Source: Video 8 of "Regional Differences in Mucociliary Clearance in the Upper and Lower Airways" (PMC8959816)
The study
The authors compare mucociliary clearance, the movement of mucus and particles by beating cilia, in the mouse nasal cavity (posterior nasopharynx, PNP, the region dorsal to the soft palate) and trachea. Preparations are examined in situ just after euthanasia.

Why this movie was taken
It is a test of how cohesive the mucus layer is. A small breach was dissected in the ciliated epithelium of the ventral surface of the PNP, exposing mucus stretched across a region without epithelial cells. The view is from outside, so the surrounding intact epithelium is seen from its basolateral side; the dorsal wall of the PNP lies behind the opening. This preparation was not humidified. Single greyscale panel under a dissecting scope, with text and arrows added by the authors. Scale bar 500 µm. Probably a normal C57BL/6N mouse (not stated for this movie). The caption mentions no added beads or dye; frame interval and duration are not given.

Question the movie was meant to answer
How does the mucus over the cell-free breach behave over time, compared with the surroundings?

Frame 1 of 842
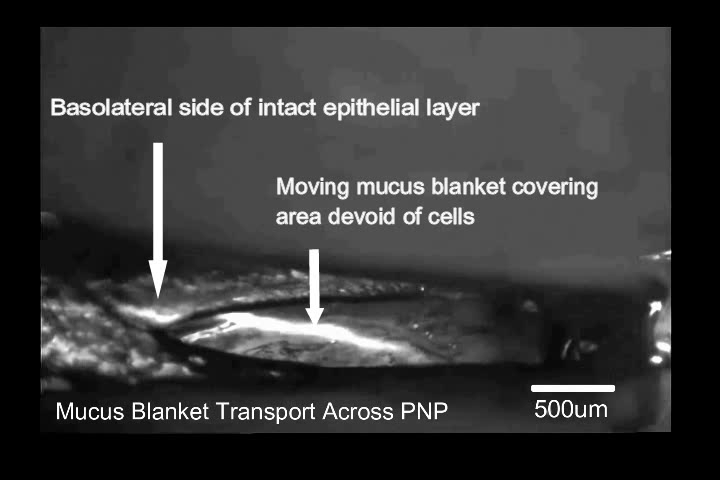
The posterior nasopharynx clears itself by coupling two parts: ciliated cells, whose coordinated beating supplies force, and secreted mucus, which carries trapped material toward the pharynx. In airways generally, cilia beat in a thin watery layer and their tips push on the mucus above. The mucus is a hydrated gel of mucin polymers, so if those polymers are linked over long distances, force applied in one place should be felt in another. The breach tests this. Mucus over the gap has no cilia directly beneath it, so any travel there would have to be pulled or pushed by mucus still riding on ciliated cells at the margins, or by contact with the dorsal wall behind. A loose, fluid mucus should instead stall, tear or drain.

At the start, the intact tissue shows its rough basolateral face around a smooth-edged opening well over a millimetre long. Within it, a continuous glossy sheen with fine streaks and specks suggests a wet film spanning the gap, which the authors label as mucus, though part of the sheen could come from the moist dorsal wall. No obvious tear is visible. The cilia are not resolved, and one frame cannot show transport; the streaks and specks are the natural markers to follow. Without humidification, drying could progressively stiffen the film.

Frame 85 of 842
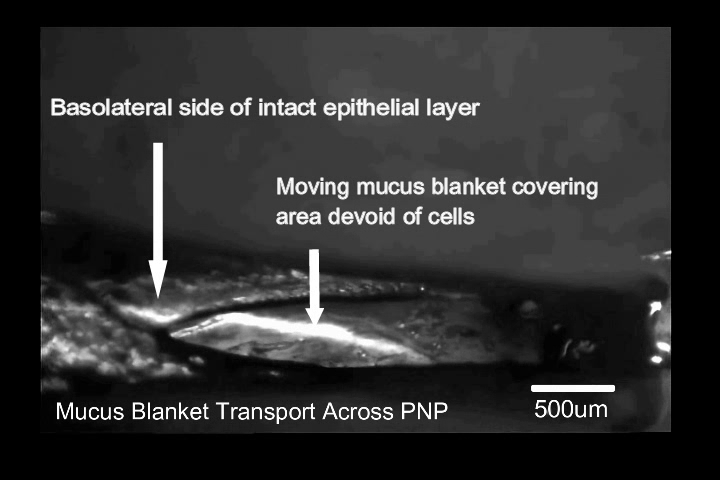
The mucus over the breach is travelling toward the narrow end of the opening as one sheet, while the epithelium around it holds still. Dark streaks, pale specks and a small bump along the edge of the sheen all shift the same way and keep their arrangement. In mid-film, the clearest ones advance at about 2 µm per frame, close to 190 µm over this interval; specks toward the wider end cover nearly half that, perhaps because the surface there is seen more obliquely. The bright points of the basolateral face move by only 2 µm or so, and the rim hardly more, so this is not drift of the preparation.

No cilia lie directly beneath this mucus, so its steady glide fits force passed through a linked mucin gel from ciliated cells beyond the margins. Contact with the dorsal wall behind could also contribute. Loose fluid would be less likely to keep its streaks and specks together over such a distance. The sheen keeps its place while inclusions pass beside it, as expected of a reflection set by surface shape or of light from the wall behind. No tear appears. The dimming includes the background, so it says nothing about drying.

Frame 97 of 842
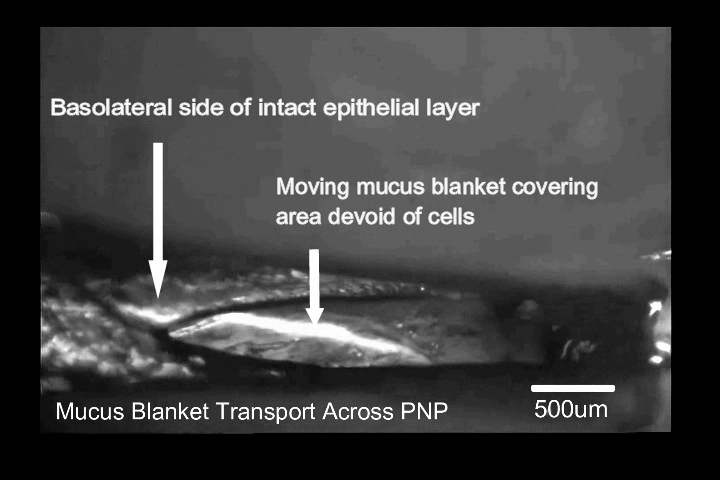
The mucus sheet keeps sliding toward the breach's narrow end, and this short interval shows it moving as a steady, continuous surface with no tear, sag or retraction. Streaks and specks beside the sheen advance together by about 25 µm, at the same pace as before, while the rim and the rough basolateral epithelium stay within a micrometre of their places.

The bright sheen keeps nearly the same outline, so mucus is passing through a fixed shape: the curvature of the wet surface has changed little, which makes collapse or rapid thinning unlikely here. That is what a linked mucin gel should do if ciliated cells beyond the margins draw it across the gap, although traction from the dorsal wall behind remains possible. The brightening extends to the background, so it reflects illumination or exposure and not a change in mucus hydration.

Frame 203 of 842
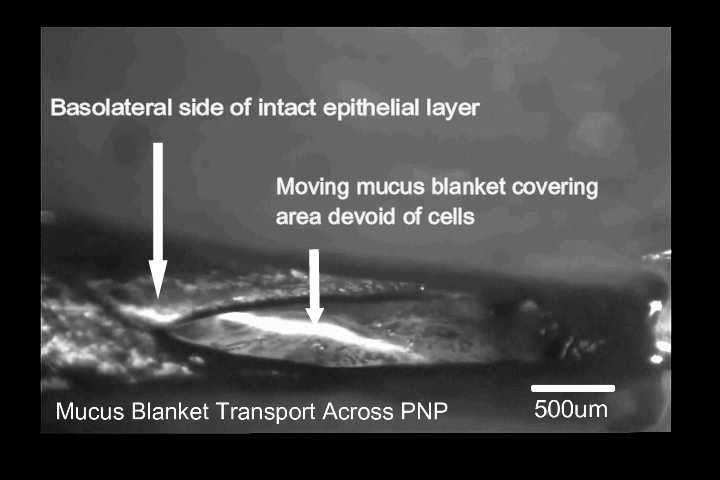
The mucus over the breach renews its contents by transport: the sheet keeps sliding toward the narrow end and new material enters behind it. Single inclusions can be followed for much of the interval. A bright speck in mid-film advances about 200 µm, and pale specks toward the wider end about 120 µm, while the basolateral epithelium moves by only a micrometre or so. Dark granules move in below the sheen from the wider side as part of the same procession, and neighbouring inclusions largely keep their spacing. Such travel of an intact pattern fits a cohesive mucin gel drawn by cilia beyond the gap better than drainage or mixing.

The film also changes locally. At the narrow end, the bright lining fades early and stays dull although the background does not dim, so the surface there has probably thinned or tilted. Drying or drainage could do this in the unhumidified preparation, but neither is shown. It does not stop the sheet. A pale body beyond the wider end stays almost in place to the end of the interval, which marks it as part of the wall or margin and not of the moving mucus.

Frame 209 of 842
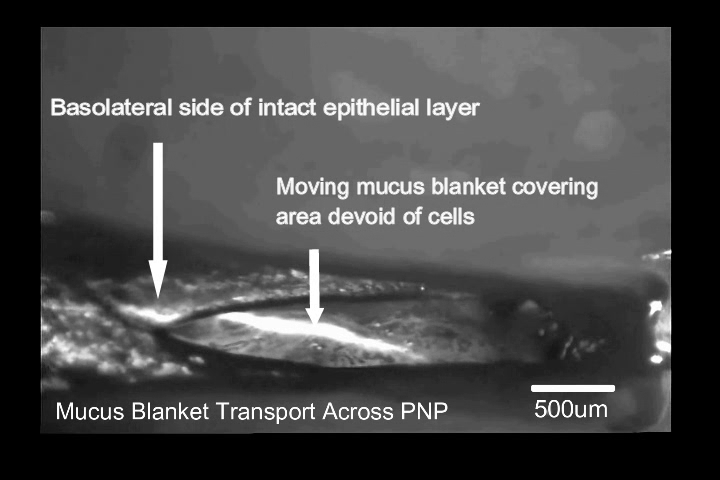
The mucus over the breach keeps gliding toward the narrow end, but six frames are too few for much to show. Streaks and granules advance together by only about 6–7 µm, less than their own width, while the rim and basolateral epithelium stay still. The pace is in line with the travel already under way, so the sheet has neither paused nor sped up.

The film remains continuous, its sheen keeps the same outline, and the dull patch at the narrow end does not spread. That argues against a sudden tear, recoil or rapid drainage at this moment. Because different inclusions move by similar amounts, the gel is still behaving as one body, although so small a step could not reveal slow stretching.

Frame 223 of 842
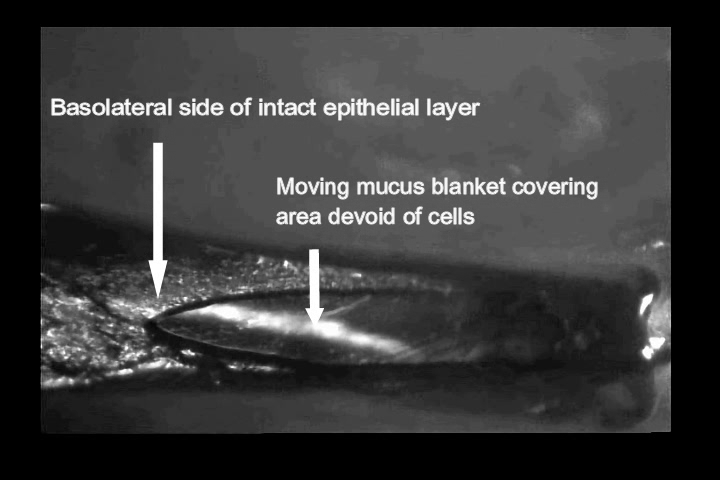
The mucus sheet is still bridging the breach and still moving, but the recording jumps twice here, so this interval joins separate moments. At the first jump the streaks and granules are replaced all at once while the basolateral epithelium keeps its place, just as the title and scale bar vanish. That fits later mucus over the same tissue after omitted time. In the ten frames that follow, the new inclusions advance about 12 µm toward the narrow end, so transport has continued across the omission.

The second jump, just before the end, changes the tissue as well as the film: the basolateral epithelium becomes finely speckled, the rim shifts slightly, the lighting drops, the sheen becomes a softer, patchy band, and a thin pale strand now lies obliquely beside it. Everything changes at once, so this is another omission, probably with new focus or lighting, and no tearing or drying is recorded. Water loss during the missing time could have altered the surfaces. The strand may be mucus drawn out under tension or a thread fixed to the rim.

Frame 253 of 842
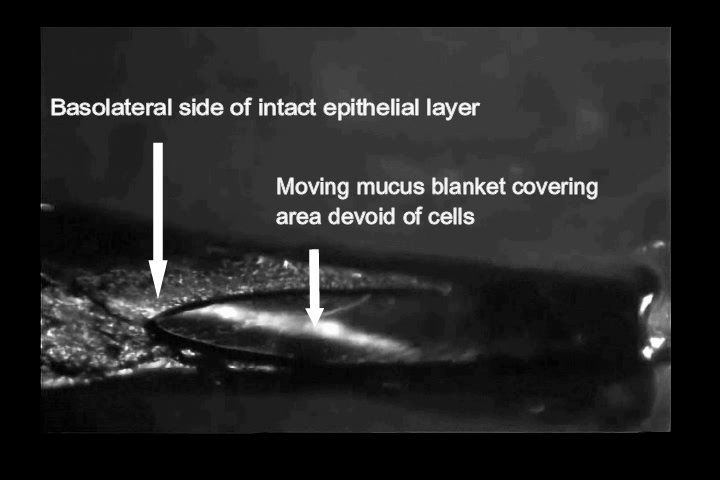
The mucus sheet keeps sliding toward the narrow end of the breach, now at under 1 µm per frame. Faint flecks near the narrow end, small bright points along the lower edge and oblique streaks past the end of the sheen all advance together by about 19 µm, while the rim and speckled basolateral epithelium hold still. Travel at a similar rate across the width of the opening fits one linked gel, drawn by ciliated cells beyond the gap. This is slower on screen than mid-film travel at the start of the movie, but time has been cut out, so drying, weaker ciliary drive or a different viewing depth cannot be told apart.

The pale strand keeps its place and angle to within a few micrometres while inclusions pass, so it is not being carried with the sheet. It is more likely anchored at the rim or part of something behind. The steady dimming includes the background, so it is not drying.

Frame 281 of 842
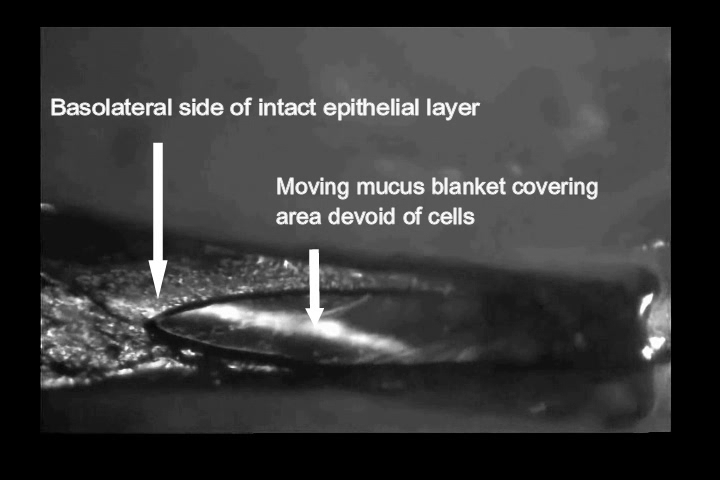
The mucus film is in motion across the breach, carrying its fine inclusions toward the narrow end by roughly 20–45 µm in this interval. The faint oblique streaks past the sheen take part in this movement, so they belong to the mucus and not to the wall behind. The rim and speckled basolateral epithelium do not move with them.

The central sheen keeps its outline while the mucus passes. There is no tear, sag or retraction, so the film bears whatever pull cilia at the margins exert without visibly deforming. The pale strand stays essentially fixed while neighbouring mucus slides on, which suggests a thread held at the rim or a fixed fold of the film. The brightening includes the background, so it reflects lighting or exposure and not rehydration or fresh secretion.

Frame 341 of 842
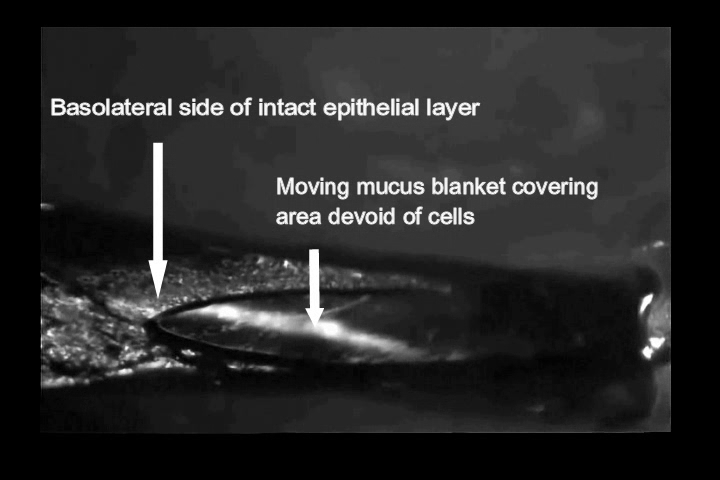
The mucus sheet continues across the breach toward the narrow end, advancing about 45–50 µm in these sixty frames. A bright inclusion near the lower edge, flecks near the narrow end and the oblique streaks toward the wider end all travel at about 0.8 µm per frame. Those streaks dim as the whole scene darkens, but they also change position, so they are mucus in transit and not fixed features of the dorsal wall.

The rim and speckled basolateral epithelium stay within about a micrometre of their places, and the sheen keeps its outline and break-up. The cell-free mucus therefore slides through a stable film shape, as expected if cilia at the margins pull on a linked gel. The pale strand creeps only a few micrometres and lags far behind the inclusions, so it is not simply carried. Water loss, if under way, has neither torn the film nor stopped it.

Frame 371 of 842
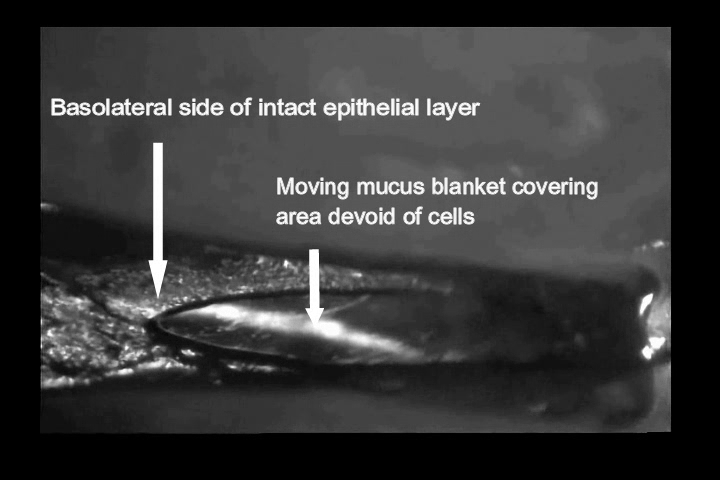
The mucus sheet keeps its slow glide toward the narrow end, with flecks near that end and bright points along the lower edge moving some 20–27 µm in these thirty frames. Their pace, a little under 1 µm per frame, has hardly changed, while the rim and basolateral epithelium remain still. At the wider end the texture is too faint here to measure reliably.

Surface tension could hold a thin wet film across the gap, but it would not by itself be expected to carry inclusions steadily one way. Continued one-way travel needs a drive, most simply ciliated cells beyond the margins acting through the mucin network, with traction from the dorsal wall as an alternative. The central sheen keeps its outline and the pale strand its angle, so the pull does not visibly distort the film. The brightening includes the background and is not a change in hydration or secretion.

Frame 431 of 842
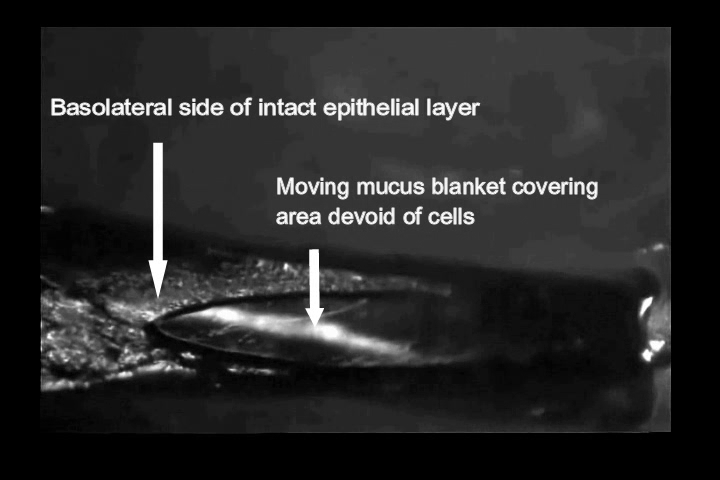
The mucus sheet still spans the breach in one piece and has moved another 40–65 µm toward the narrow end in these sixty frames. Short pale flecks below the sheen near the narrow end, points along the lower edge and streaks past the sheen all go the same way, at about 0.7–1.1 µm per frame. New flecks come into view from behind as others approach the narrow end, so the film over the gap is continually resupplied from one side and removed at the other.

The whole preparation shifts slightly sideways to this travel, by some 15 µm, but rim and basolateral epithelium move together and the mucus keeps advancing relative to them. The sheen keeps its course and the pale strand nearly keeps its place. No retraction or wrinkling appears at the rim, so any pull from cilia beyond the gap is passed on without visibly deforming the margins. The late darkening includes the background, so it says nothing about hydration.

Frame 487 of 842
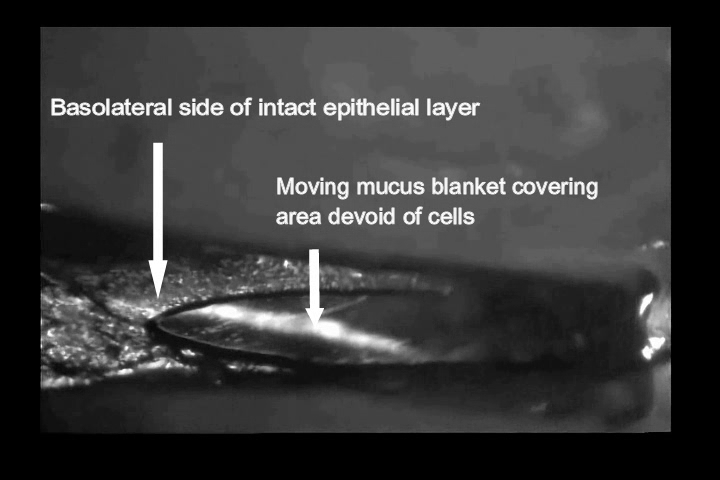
The mucus beneath and beside the sheen is being carried toward the narrow end of the breach while the film itself stays intact. Pale flecks and short oblique streaks advance roughly 35–65 µm in this interval, and individual ones can be followed throughout at about 1 µm per frame. This is transport and not glints flickering in place. The bright points of the basolateral epithelium stay put relative to the rim, so the preparation is not drifting with the mucus.

Flecks near the narrow end gather into a denser, sharper group, perhaps because mucus crowds together where the opening tapers, or simply because material richer in inclusions has arrived. Toward the wider end, the thin tail past the sheen is mucus too, since its streaks move with the rest. The pale strand again barely shifts. The film shows no tear, sag or retraction, as expected of a cohesive gel drawn by ciliated cells beyond the gap.

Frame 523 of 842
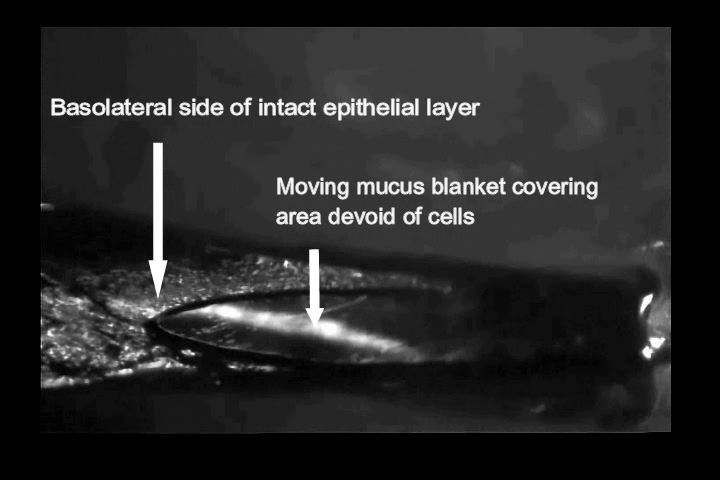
The mucus film remains whole across the breach and keeps moving toward the narrow end, by about 23–35 µm over these thirty-six frames. The short oblique streaks and flecks below the sheen travel as a group, holding their arrangement as they go, so glints from a rippling surface are a poor explanation and small inclusions riding in a linked gel a good one. Their change in contrast as the scene dims is only lighting.

The rim and basolateral epithelium keep their places and the pale strand lags almost motionless, so the sheet slides past fixed surroundings. Any pull from ciliated cells beyond the gap is not visibly stretching the film or its margins, and drying has not visibly tightened or slowed it.

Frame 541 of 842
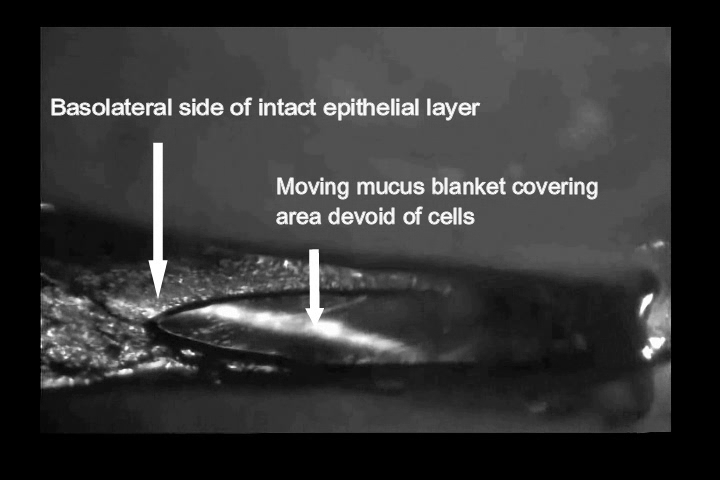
The mucus film is still intact and still gliding over the breach, with its streaks and flecks advancing about 15–30 µm toward the narrow end in these eighteen frames. Their pace, about 1 µm per frame, matches that of the preceding stretches, so the sheet has neither stalled nor sped up. The rim and basolateral epithelium hold still and the pale strand stays almost anchored.

Steady travel without distortion means the pull from ciliated cells beyond the gap is still reaching the cell-free mucus. The film shows no tearing, recoil or visible tightening. If water loss in this unhumidified preparation is stiffening or thinning it, that does not yet show in its speed or outline. The general brightening includes the background and says nothing about the mucus.

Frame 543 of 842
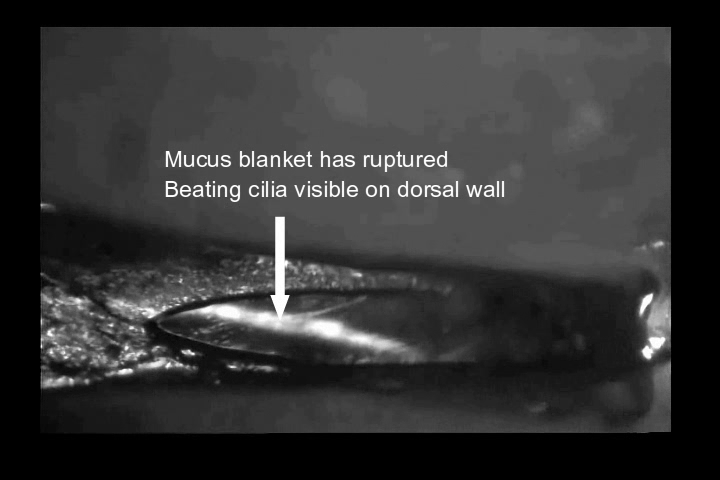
The mucus blanket is still whole in these two frames, although the caption now says that it has ruptured and that beating cilia are visible on the dorsal wall. The same flecks and streaks, the sheen, the pale strand, the rim and the basolateral epithelium are all unchanged as the wording switches. Displacement is within about a micrometre, too small to judge transport over so short a step.

The caption therefore does not mark a rupture in the picture here. Flecks that had been riding steadily across the gap are still in place, so the film that carried them has not yet failed. Beating cilia cannot be seen through it at this scale. The authors' wording probably labels a phase of the recording and is not timed to the event itself.

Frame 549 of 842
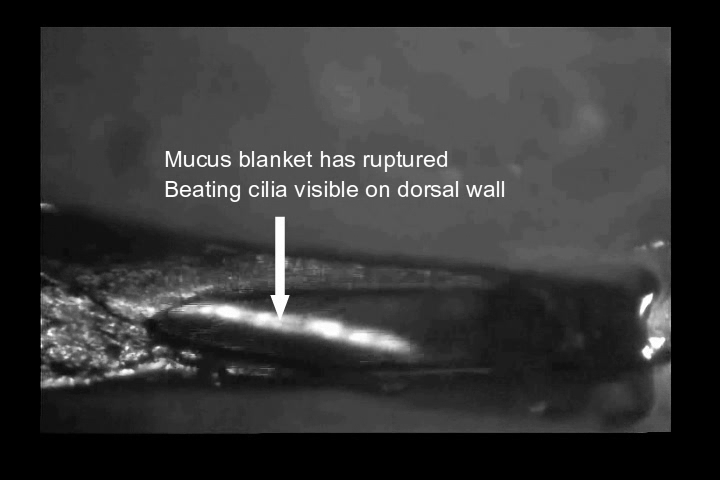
The mucus blanket ruptures: it is still intact and sliding toward the narrow end, then fails within about two frames at the end of this interval. In the first four frames its flecks advance another 3–7 µm at their usual pace. Then the flecks, the pale strand and the fine lower edge give way together, and traces of the intact film are mixed with the opened gap in the same image, as if it caught the break in progress. The lighting, the far tissue and the background carry on without a jump, so this is the event itself and not a change of shot.

The lower margin has already begun to move away from the opening, by roughly 10–25 µm, so the film had probably been under tension that held the margins together. Such sudden loss fits a thin gel sheet tearing as a whole and not slow drainage. Drying is a plausible cause in this unhumidified preparation, but nothing here measures water loss. The bright band left behind is light reflected from the moist dorsal wall; single cilia are not resolved.

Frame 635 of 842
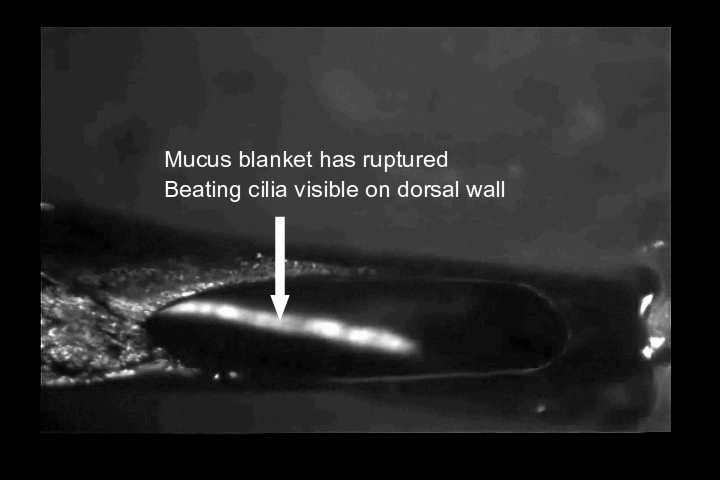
The margins of the breach spring apart as the mucus blanket lets go, leaving an open hole with the dorsal wall exposed. Within the first few frames the tissue on the two long sides lies roughly 40 µm farther out on each side than it did under the intact film, and it then creeps outward more slowly. The far-left basolateral epithelium and the tissue beyond the wider end stay nearly still, so this is recoil around the opening. It suggests the blanket had been pulling the margins together, by gel tension, surface tension or both. A fine bright line traces the edge around the wider end, probably the wet cut edge or mucus drawn back onto it.

None of the strand, flecks or streaks returns, which shows they were carried by or attached to the film. A row of small glints on the lower rim shrinks to two, perhaps as fluid drains or dries. The beaded band on the dorsal wall stays in place, and its flicker is no greater than that of the epithelium's bright points, so the ciliary beating named in the label is not resolved here. No mucus re-forms over the gap.

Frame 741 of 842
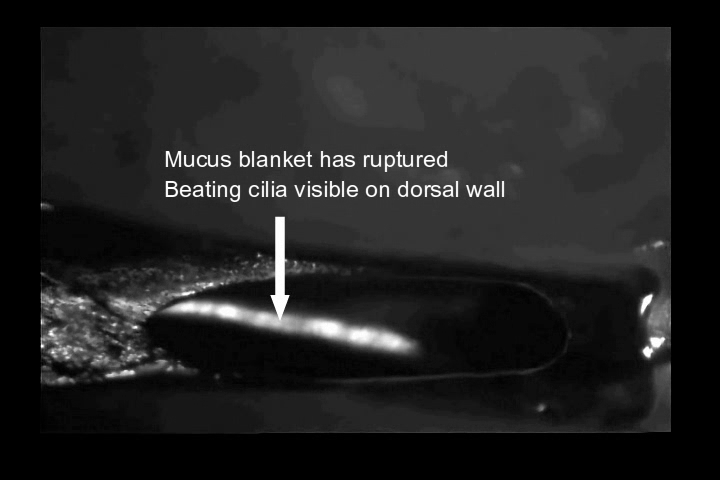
The breach stays open and the dorsal wall keeps a wet, reflective surface, with no mucus re-forming across the gap. The beaded band holds its position, and its small changes in contrast follow the lighting; its flicker is no greater than that of the neighbouring epithelium. Cilia may be disturbing the fluid in place, as the authors' label says, but this view does not resolve it, and no material is carried along the band.

The one clear progressive change is at the rim near the narrow end, where two small glints shrink and fade to a faint trace. They keep fading while the whole scene brightens and then dims, so lighting does not explain it. Small beads of fluid or mucus left on the cut edge are probably drying, draining or flattening; in this unhumidified preparation drying is plausible but not proven. The margins creep outward by only about 5 µm more, so recoil of the opening is nearly over, and the nearby basolateral epithelium barely moves.

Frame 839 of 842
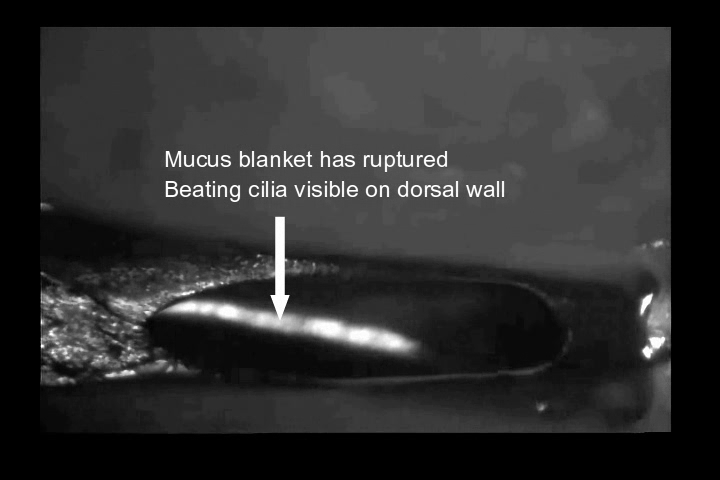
The breach remains open to the end, and mucus does not spread back across it. The rim stays within a few micrometres of its place and the bright points of the basolateral epithelium do not move, so recoil has ended and the tissue is not visibly shrinking. The last trace of the small glints at the rim near the narrow end fades almost to nothing, continuing the loss seen before and fitting residual fluid that is drying or draining. The late brightening includes the background, so it is not rewetting.

On the dorsal wall, the reflective band stays fixed, and its slight variation is no stronger than that of the epithelium. The label of beating cilia therefore rests on the authors' view and is not shown here. If those cilia are still active, the blanket failed without a general loss of ciliary function. Once the mucin network is broken, cilia at the margins probably have nothing left to pull across the gap, though little fresh mucus arriving would look the same. The contrast with the intact film, whose inclusions travelled steadily until it broke, supports transport by a continuous sheet.

